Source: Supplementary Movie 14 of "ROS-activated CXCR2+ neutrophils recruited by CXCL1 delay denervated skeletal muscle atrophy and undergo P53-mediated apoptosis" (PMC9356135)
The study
The authors cut the sciatic nerve on one side in mice, so that the gastrocnemius (calf) muscle loses its nerve supply without being injured directly. They ask whether neutrophils are present in this muscle and what they do there, and they also examine its blood vessels.

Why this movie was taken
It is one of a time series (0 h to 14 days after nerve cutting) examining the muscle's blood vessels. It is a spinning-disk confocal intravital recording of the exposed gastrocnemius of a mouse under isoflurane, 3 days after denervation (label 'Den-3d'); the mouse is presumably wild-type C57BL/6. Single panel. Green is FITC-albumin, a fluorescent protein tracer injected into the bloodstream after denervation; no other colour is shown. A fixed yellow arrow is drawn on the image; in the related figure, large yellow arrows mark blood vessels and small ones muscle fibres, but which this one marks is not stated. Scale bar 10 µm. Frame interval and total duration are not stated.

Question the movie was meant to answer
Where is the injected albumin tracer in the muscle 3 days after denervation, and how does its signal behave over the recording?

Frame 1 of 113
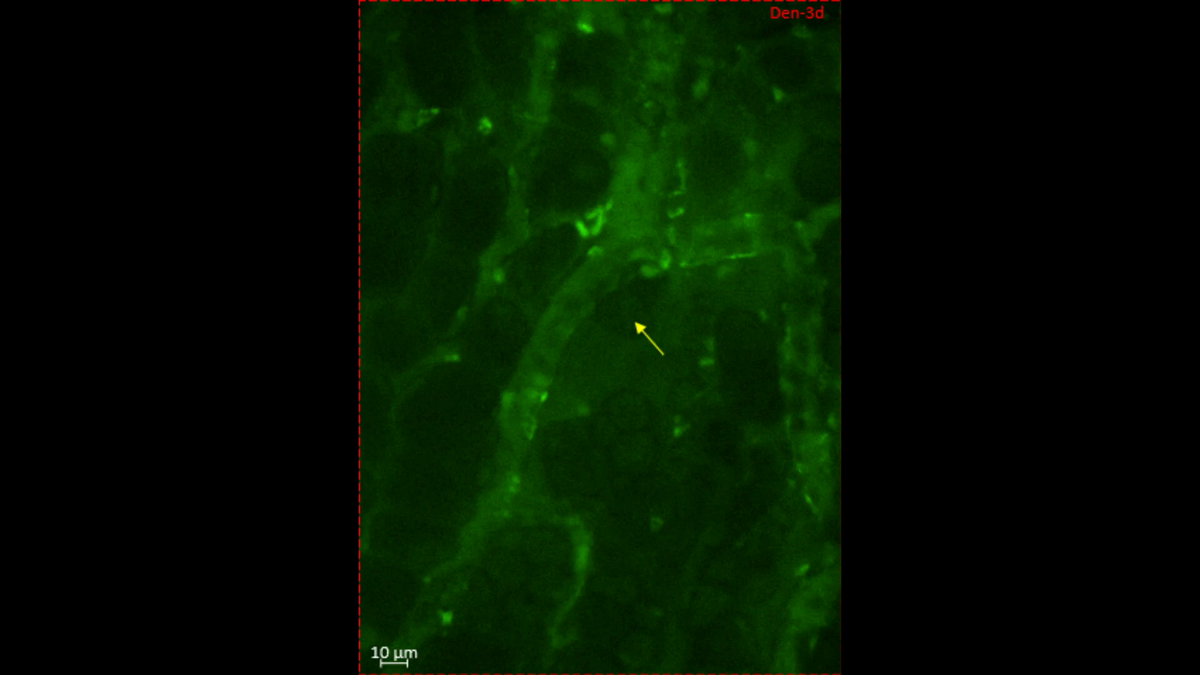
The calf muscle here has been without its nerve for three days, while its blood supply was not directly cut. Long muscle fibres are fed by capillaries running between them and draining into venules. Endothelial cells normally keep most albumin in the plasma, letting only a little cross into the interstitium, where lymphatics return it. FITC-albumin therefore tests the barrier: a tight wall should give bright lumens beside dark tissue, whereas a leaky one lets tracer spread between the fibres and perhaps into damaged ones.

In this frame albumin outlines a branching channel, probably a venule, about 20 µm wide in its trunk and 13 µm in its long limb, with thinner capillary-like branches. A second vessel of similar width runs along the opposite side of the tissue beyond the arrow and is also filled. Rounded dark profiles about 30 µm across are probably muscle fibres that exclude the tracer. The arrow tip lies on one smaller dark profile, and beside it is a brighter patch about 30 µm across with a rather sharp border. Escaped albumin could give that signal, but the border would also suit a more autofluorescent fibre, and one frame cannot show leakage in progress. Small bright bodies and short curved strands cluster along the vessel; they may be perivascular or endothelial cells that took up albumin, or tracer trapped at the wall, but no marker identifies them. Flow cannot yet be judged.

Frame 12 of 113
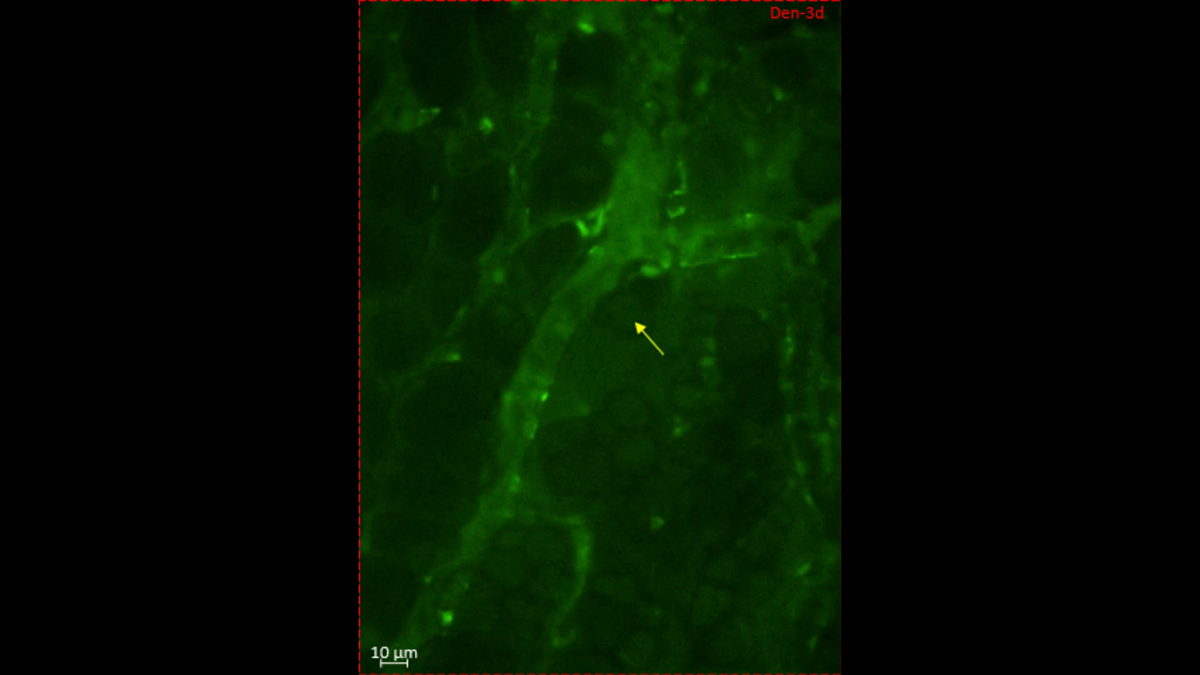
A second vessel, beyond the arrow, abruptly loses its plasma signal. Between frames 10 and 11 albumin disappears from its lumen over roughly 100 µm of length, while the bright deposits along its wall and the neighbouring fibres stay where they were. A sudden shift of focus would have changed those too, so the lumen itself probably changed: red cells may have replaced the plasma, or the vessel may have narrowed. Albumin alone cannot tell which. By the end the side branch of the main vessel is starting to brighten, so blood is being redistributed, or its cell content is changing, in more than one vessel.

In the long limb two rounded gaps about 5 µm across keep their places through most of this interval. Cells carried by blood should not do so; these are probably blood cells held at the wall, perhaps leukocytes, though a fixed dent in the lumen would look alike.

The denervated muscle shows no clear new albumin leak. The patch beside the arrow does not brighten, and no front of signal spreads from either vessel. Faint rounded profiles about 15 µm across gain contrast beyond the arrow, probably through a slow focal drift; they could be small fibres, fat cells or other cells.

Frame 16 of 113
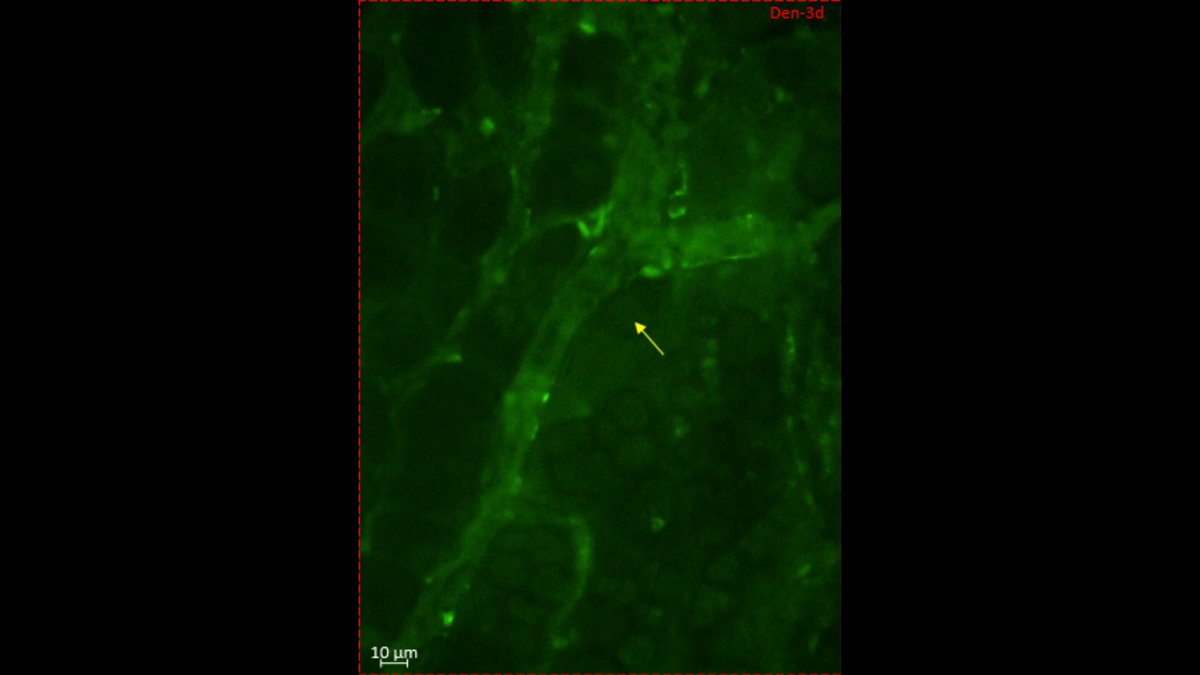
Blood in the main vessel changes composition, a few frames after the neighbouring vessel lost its plasma signal. Albumin marks plasma while blood cells exclude it. The side branch first holds dark gaps, some about 5 µm across and so compatible with blood cells, then fills with a brighter, more even signal that extends away from the junction. The trunk then dims by about a fifth within a single frame step (14 to 15) and becomes mottled, and the upper part of the long limb follows. Cell-rich blood has probably replaced plasma-rich blood in the trunk while the side branch received the opposite.

The step is too abrupt for the slow focal drift that is also under way, and the strands beside the trunk keep their places. Flow or the supply to each vessel has probably shifted, but the movie does not report the cause.

A rounded gap farther along the limb stays in place while the blood around it changes, which fits a cell held at the wall. The patch beside the arrow does not brighten as the branch fills, so albumin shows no visible new escape.

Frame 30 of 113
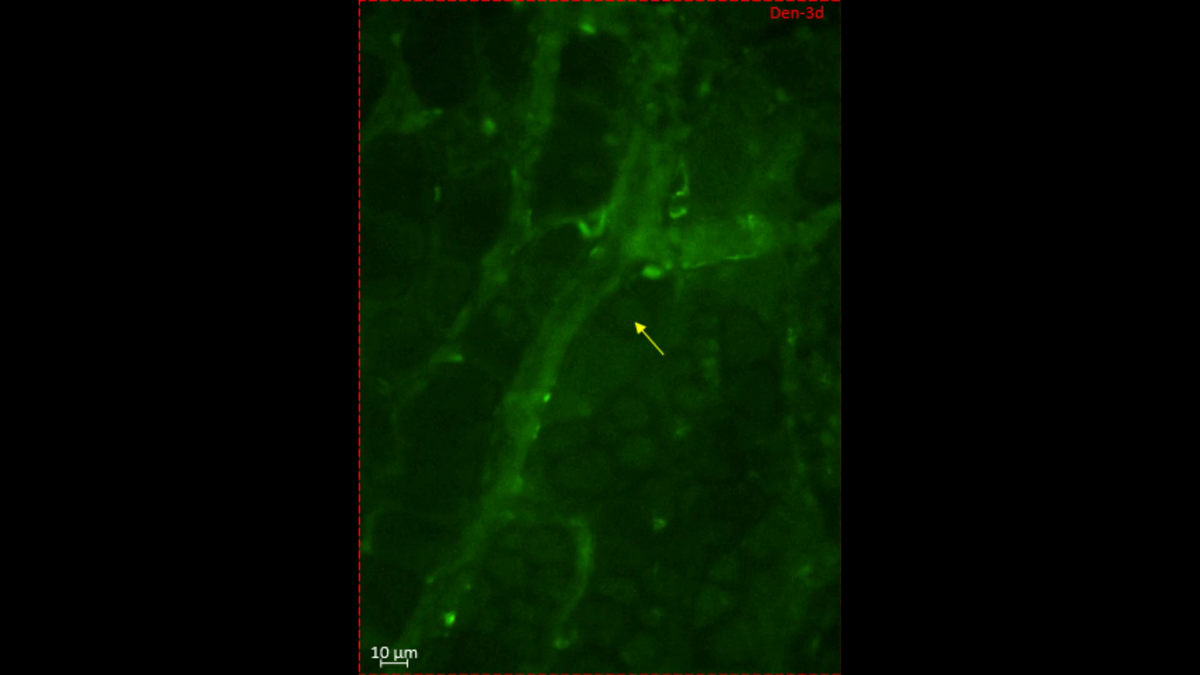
Blood keeps flowing through the denervated muscle, and its cells and plasma now show as separate streams. The long limb carries dark gaps about 5-10 µm across, probably blood cells or small clumps of them, then fills more evenly with albumin-rich plasma. Most gaps differ from one frame to the next, but one about 5 µm across, near the bright deposits farther along the limb, holds its place until about frame 25. It behaves like a cell stuck to the wall, possibly a leukocyte, rather than one in the stream; a fixed dent in the lumen is also possible. By the end, lengthwise dark and bright bands run through the trunk and limb, as expected when cells travel in lanes and blur faster than the camera can freeze them. The side branch stays evenly bright.

The changing patterns have no consistent order along the vessel, so they do not show which way the blood runs. Side-by-side streams could fit tributaries joining in a venule, but do not prove it.

Albumin still shows no new spread beside the arrow. The small rounded profiles beyond it are faintly brighter than their borders, the reverse of tracer filling only the spaces between cells; weak autofluorescence or earlier uptake could explain this.

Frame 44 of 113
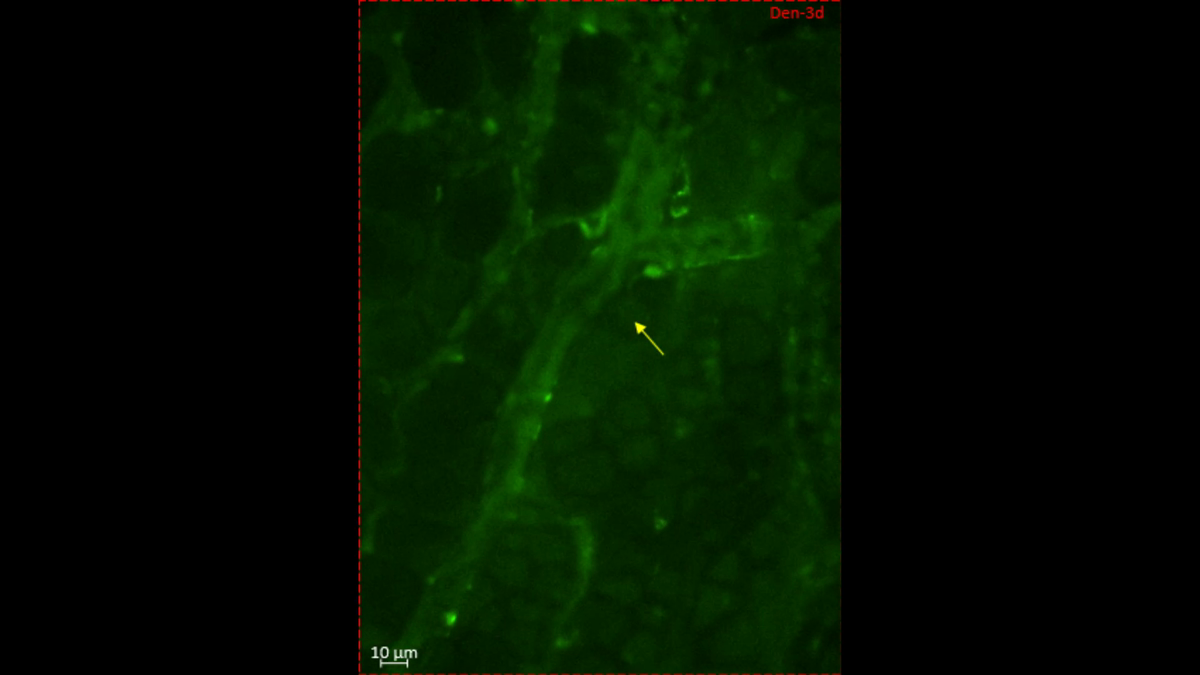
Blood cells replace plasma in the side branch, so the vessel keeps being perfused while its contents change. The branch begins evenly filled with albumin, then its core darkens and breaks into gaps about 5 µm across, leaving brighter rims along both walls. Such a pattern is expected when red cells crowd the centre of a small vessel and leave a plasma-rich layer at the wall, although albumin bound to the wall could add to the rims.

The trunk also develops a long dark core, and a gap about 10 µm long briefly interrupts the limb near the arrow before albumin refills it. This was probably a passing cluster of cells rather than a lasting plug. By the end, dark and bright lanes run from the trunk through the junction into the limb; flow direction is still unresolved.

The albumin haze beside the vessel and the rounded profiles beyond the arrow do not visibly brighten, so this interval adds no evidence of fresh leakage.

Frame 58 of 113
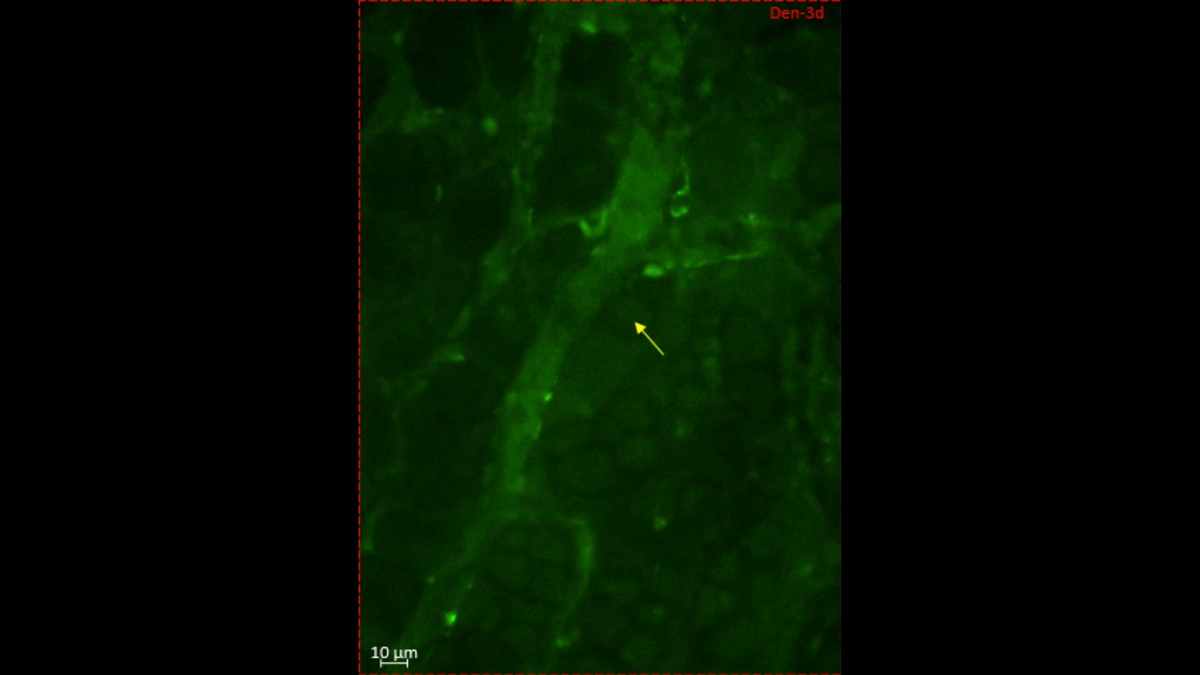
Plasma-rich and cell-rich blood are now split unevenly between the vessels meeting at the junction. The trunk loses its dark core, turns mottled again, then fills more evenly with albumin, though not to the level it had at the start. The limb near the arrow is interrupted by dark stretches compatible with cell clusters. In some frames plasma in the trunk ends in a blunt edge just past the junction, in others the limb is filled. The pattern is almost entirely new in each frame, so these are snapshots of blood moving faster than the recording, and their order cannot give its direction.

The side branch instead stays dim inside, probably packed with red cells. Uneven sharing of cells is known where a vessel divides (shown in microchannel networks, PMC6941945), and a separate inflow could also explain it; slowed flow there is possible too.

The bright line along one wall of the side branch persists as its lumen dims, so that rim is better explained by albumin held at the wall or in a cell than by the flowing plasma layer I favoured earlier.

Haze around the arrow does not rise even as the adjacent limb refills, so there is still no visible fresh leak.

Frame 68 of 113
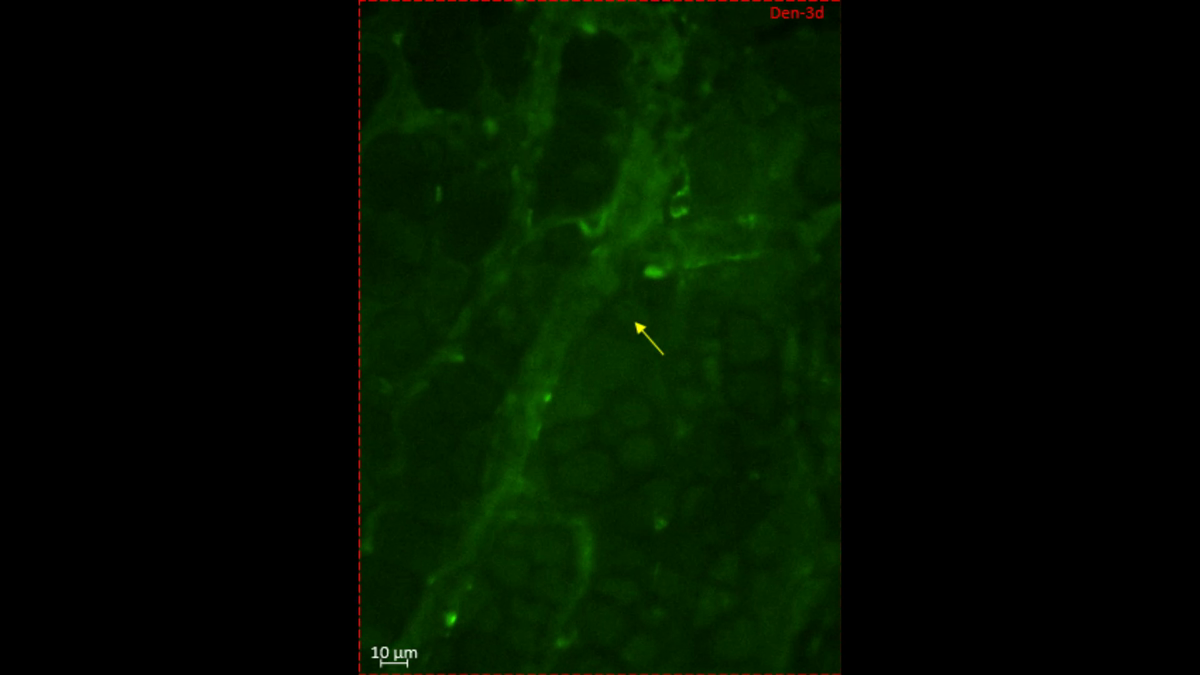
The main vessel keeps exchanging plasma-rich for cell-rich blood, so it remains perfused three days after denervation. The limb near the arrow develops a dark core between paler edges, refills with albumin crossed by oblique dark bands, then turns dark-cored and dim again. These reversals fit successive trains of blood cells, probably red cells, separated by plasma, rather than a lasting clot or a vessel closing down. By the end the trunk is also streaked and dimmer, while a narrow albumin-rich lane runs along the limb farther from the junction.

Plasma again stops short just beyond the junction, but no edge can be followed steadily down the limb, so flow direction remains open.

The side branch stays mostly dim inside while the main vessel turns over repeatedly. Persistently cell-rich or slower flow could explain this.

The wall-associated bodies stay put, and the haze beside the arrow does not clearly rise, so retained tracer is visible without evidence of new leakage.

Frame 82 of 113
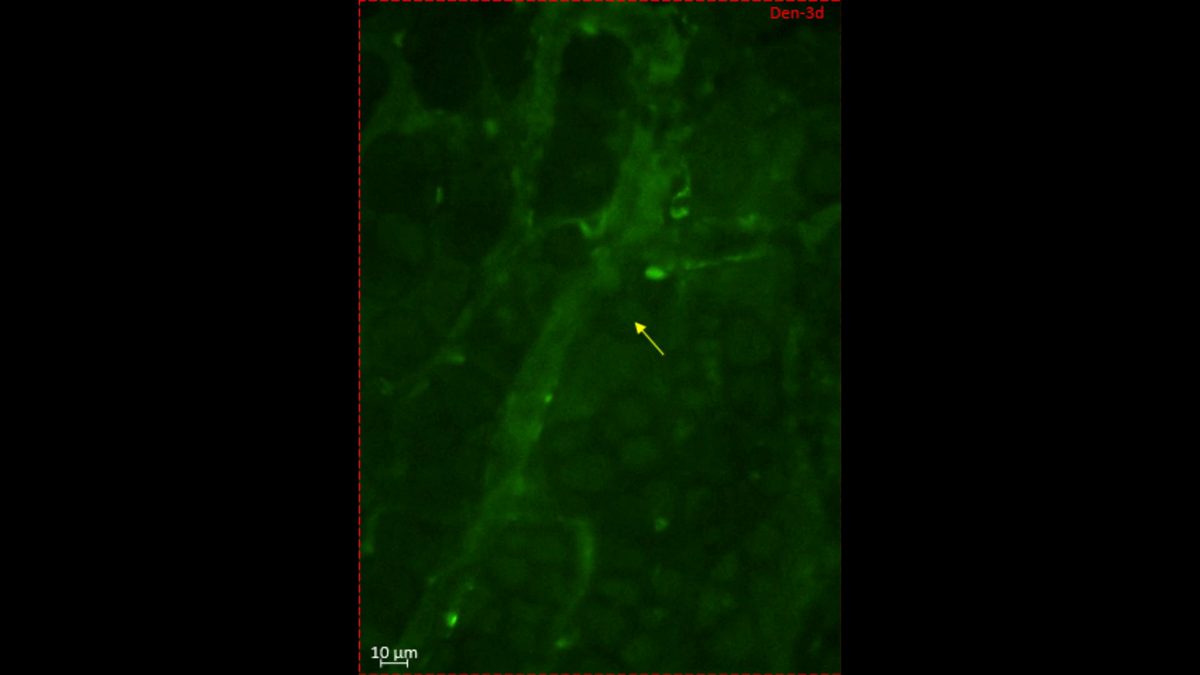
The limb beyond the junction passes from plasma-rich to cell-rich blood and back, with its longest dim stretch so far. Albumin first thins to a dark core with paler edges, then disappears next to the junction while a plasma-rich segment remains farther along. That segment fades in turn, leaving much of the limb nearly as dim as the surrounding tissue around frames 73-77. The trunk stays filled in most frames; its plasma often ends bluntly at the junction, and later the limb regains albumin at its former width. A long run of red cells probably displaced the plasma; a brief stall of packed cells is possible, but a lasting clot is not. The recording is too slow to show whether clearing and refilling start at the junction.

A rounded gap about 5 µm across now keeps its place in the limb near the arrow while the blood around it changes. It is probably a cell held at the wall, perhaps a leukocyte; a fixed dent in the lumen would look the same.

Deposits along the limb soften somewhat, so a slow loss of focus may add to the dimming, although it cannot explain the return of plasma. The haze near the arrow does not rise on refilling, so no fresh leak is visible.

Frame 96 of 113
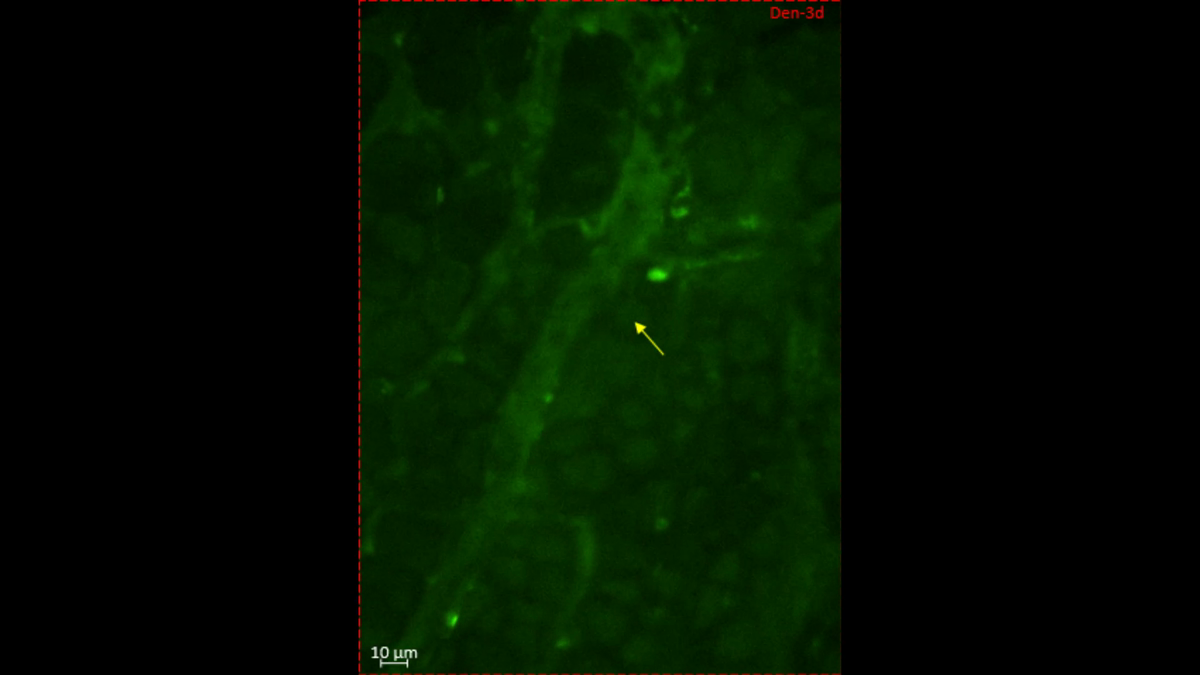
Blood in the main vessel keeps alternating between cell-rich and plasma-rich flow, so the vessel is still perfused. Albumin fades from the limb beside the junction while the trunk stays filled. A dark core between paler edges shows in the trunk, probably red cells travelling along its centre, and by the end trunk and limb share one continuous, fairly even signal. Because plasma repeatedly stops just past the junction, a cell-rich stream may join there from another inflow, or the vessel may dip slightly out of focus.

The small gap in the limb near the arrow is still in the same place through nearly every frame, while plasma and cells pass around it. A blood cell attached to the wall would do this; in other muscle venules neutrophils are known to adhere and then crawl (PMC3603207), but nothing here labels the cell.

One bright body at the junction gains about a quarter in peak signal and shifts by roughly 1.5 µm relative to its neighbours, while most other deposits hold or dim. It may be a cell that has taken up tracer and is moving, or an object coming into focus. The haze beside the arrow does not clearly rise, so there is still no visible fresh leak.

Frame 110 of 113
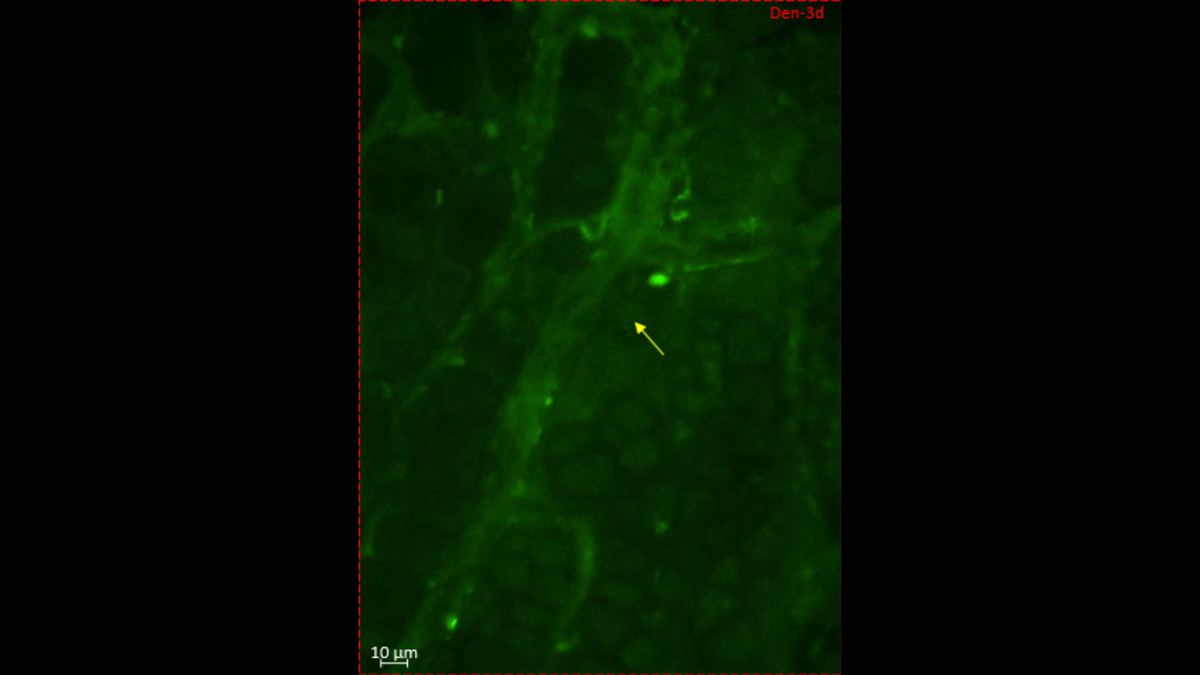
Cell-rich and plasma-rich blood keep alternating through the main vessel, so it is still carrying blood near the end of the recording. The trunk shows dark lengthwise cores, and the limb near the arrow loses and regains its albumin. A rounded gap about 7 µm wide, perhaps a single blood cell or small clump, appears in the trunk where its dark core has been present in most frames; later the limb beside the junction thins to streaks while plasma remains farther along. Each frame catches almost a new arrangement, so the order of these changes says nothing firm about flow direction. The small gap that had held its place in the limb shifts slightly and fades, as a wall-attached cell might if it moved on, though continuing focal drift could do the same.

The side branch briefly fills more evenly between its bright rims, around frame 101, before dimming again. Its contents probably exchange too, which makes the slowed flow I considered less likely to be a lasting stall.

The bright body at the junction gains a little more signal while the other wall-associated bodies persist, and the haze by the arrow does not rise appreciably. Albumin is therefore seen in flowing plasma, in deposits and perhaps faintly in the tissue, without visible ongoing leakage; slow or earlier escape remains possible.

